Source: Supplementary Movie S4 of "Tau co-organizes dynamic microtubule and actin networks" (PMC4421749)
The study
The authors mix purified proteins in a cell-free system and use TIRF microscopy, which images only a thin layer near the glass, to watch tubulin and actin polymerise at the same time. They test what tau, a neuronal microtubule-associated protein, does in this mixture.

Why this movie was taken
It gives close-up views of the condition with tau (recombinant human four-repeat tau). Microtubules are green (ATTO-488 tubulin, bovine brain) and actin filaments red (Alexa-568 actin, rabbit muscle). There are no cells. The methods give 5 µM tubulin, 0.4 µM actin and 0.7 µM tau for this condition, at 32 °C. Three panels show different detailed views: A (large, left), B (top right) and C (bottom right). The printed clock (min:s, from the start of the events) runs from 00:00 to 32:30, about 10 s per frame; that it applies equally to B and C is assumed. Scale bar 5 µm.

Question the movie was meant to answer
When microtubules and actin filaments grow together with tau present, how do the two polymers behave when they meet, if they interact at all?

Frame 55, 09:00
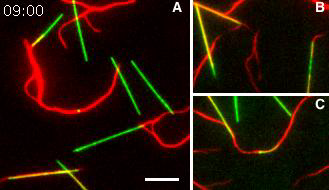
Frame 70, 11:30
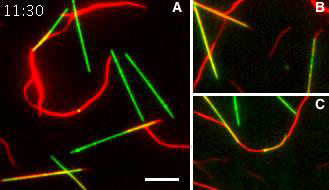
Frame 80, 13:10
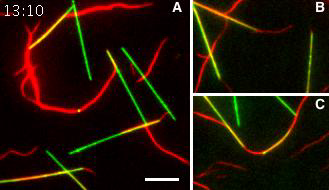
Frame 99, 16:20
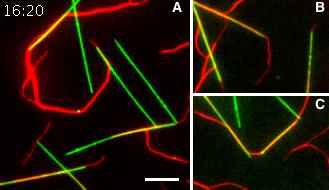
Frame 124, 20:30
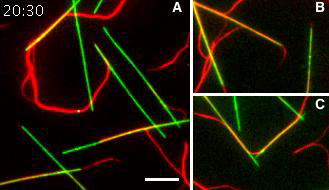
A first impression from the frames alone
Actin growth seems directed towards the slow microtubule end, hinting at a preferred relative polarity. Seen: actin advances along A's middle composite towards its slow end at about 0.45 µm/min. The tails at two nearly stationary ends lengthen: the lower-left composite's tail from about 3 to 5-6 µm between 16:20 and 22:10, and the left oblique microtubule's tail until it bridges to its neighbour by 24:00. At B's fast-growing tip the free tail instead shortens by about as much as the tip advances (16:20-23:10), leaving little room for growth of its free end. Known: barbed ends should grow about 0.5 µm/min at 0.4 µM actin, pointed ends much less. Inference: in all four cases the barbed end could face the slow, probably minus, end. Tau is not known to read polarity in this way, and four cases could be chance.

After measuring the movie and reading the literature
Actin runs both ways along tau-linked microtubules
Actin filaments stuck to microtubules by tau grew towards the slow microtubule end in 6 of 8 cases that could be scored in the movies and towards the fast end in 2, so both pairings occur and the numbers are too small to show a preference.

First, what could not be tested: neither polymer carries a polarity mark, and the sample was hand-picked. I infer the plus end from microtubule speed and the barbed end from the moving actin edge.

Tau sticks actin to the sides of microtubules. The first reader thought actin in Movie S4 was aimed at the slow, probably minus, end. The main case is real: on A's middle microtubule a smooth front moves for about 22 min at 0.47 µm/min (stated scale) towards the end growing at 0.19, away from the end growing at 0.61. The lower-left tail lengthens steadily from about 1 to 7 µm. The left oblique case was read by eye only. In B, tip plus tail is roughly constant, but about 20 px vanish near frame 120 and the tail seems to hold more than one filament. One of the four is thus a clean direction reading.

I then scored fronts in S4, S3 and S5. Six of eight run towards the slow end and two towards the fast end. Four are clean: A middle, S5-1 and S5-8 towards the slow end, S5-5 towards the fast end. In S5-5 one actin edge stands still and the other runs at 0.84 µm/min towards the microtubule's fast end, on what begins as a single isolated microtubule. Nearby, S5-1 does the opposite. A strict rule is therefore excluded.

A weak bias is not. Six of eight gives p=0.29; nine of eleven with the weaker S4 tails gives 0.065. Both lean against my reading. Tails are biased, because a fast microtubule end covers them (inference). Two stepwise fronts heading for the fast end in S4 were left out as possible zippering. The paper's Fig. 2b and 2h add one or two fast-directed examples, making 6 of 10 fronts, p=0.75.

The S4 scale bar disagrees with Fig. 2a by about 1.7-fold for the same field (by eye), so the first reader's match to 0.5 µm/min is not safe evidence. Directions stand.

The source paper already shows the real part. Fig. 2a's arrows follow this very front, the text reports guided growth, and Fig. 2b,h show the other direction; I found no orientation count. Searches of open papers found no study of relative polarity under tau.

Most likely each filament grows in whatever direction it landed. Marking microtubule polarity and scoring every single filament would settle whether a bias remains.

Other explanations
1. A statistical bias of barbed ends towards the MT minus end. For: 6 of 8, or 9 of 11 with tails. Against: S5-5, S5-4 and Fig. 2b,h; p=0.29 for fronts. About 15%. A strict rule is excluded.
2. Visibility bias: a lengthening tail is easy to see at a slow end and hidden by a fast one. Likely for the 3 S4 tails. Weaker for lattice fronts, since fast-directed fronts remain visible behind the tip (S5-5). Inference, not measured.
3. Zippering rather than growth. Fits the stepwise A upper-left and A right oblique fronts, both moving towards the fast end and not counted. Not A middle, S5-1, S5-5 or S5-8, which are smooth.
4. Movement in and out of the TIRF layer. Fits sudden tail loss in B; not the 15 min steady growth in the lower-left tail.
5. Mixed-polarity bundles. Plausible for S4 left oblique, lower-left and B; untested. Actin edges advancing both ways on one MT are seen in S3-j and S5-a.

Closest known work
Nearest: PMC4421749 (source, opened). Same: guided actin growth, including this very front in Fig. 2a and the opposite direction in Fig. 2b,h. Left as new: only an orientation count, which is inconclusive.
PMC5719408 (opened by search words): tau binds F-actin by short helices, dynamic and multivalent; no MT/actin polarity in the passages found.
PMC12402178 (anillin, opened by search words): MT-MT crosslinking is polarity invariant; MT-actin polarity not in the passages found.
PMC6831992 and PMC2784441: search hits only, not opened.

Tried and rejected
My first count (4:3) was revised: S3-j dropped because its front fit failed twice (residuals 2.97 and 2.22 µm) and its actin advances at both edges; S3-i, S3-k, S5-4 and S5-7 added after closer kymographs. This moved the movie count towards the slow end, against my reading. An early S5-4 fit (1.91 µm/min, 10 points) is not used. Automatic B tail tracing merged with the shaft, redone with a mask. Not scored: S5-2 (two overlapping MTs, similar end speeds), S5-3, S5-6, S5-9 to 11 and the ΔN lines a-f (ends off panel, overlapping, or both actin edges moving), S3-l to q, B left and B right (other MT end off panel). S6 not scored. The S4 upper-left front (0.72 µm/min, towards the fast end) and the right oblique front were left out as possible zippering; counting them would weaken the lean.

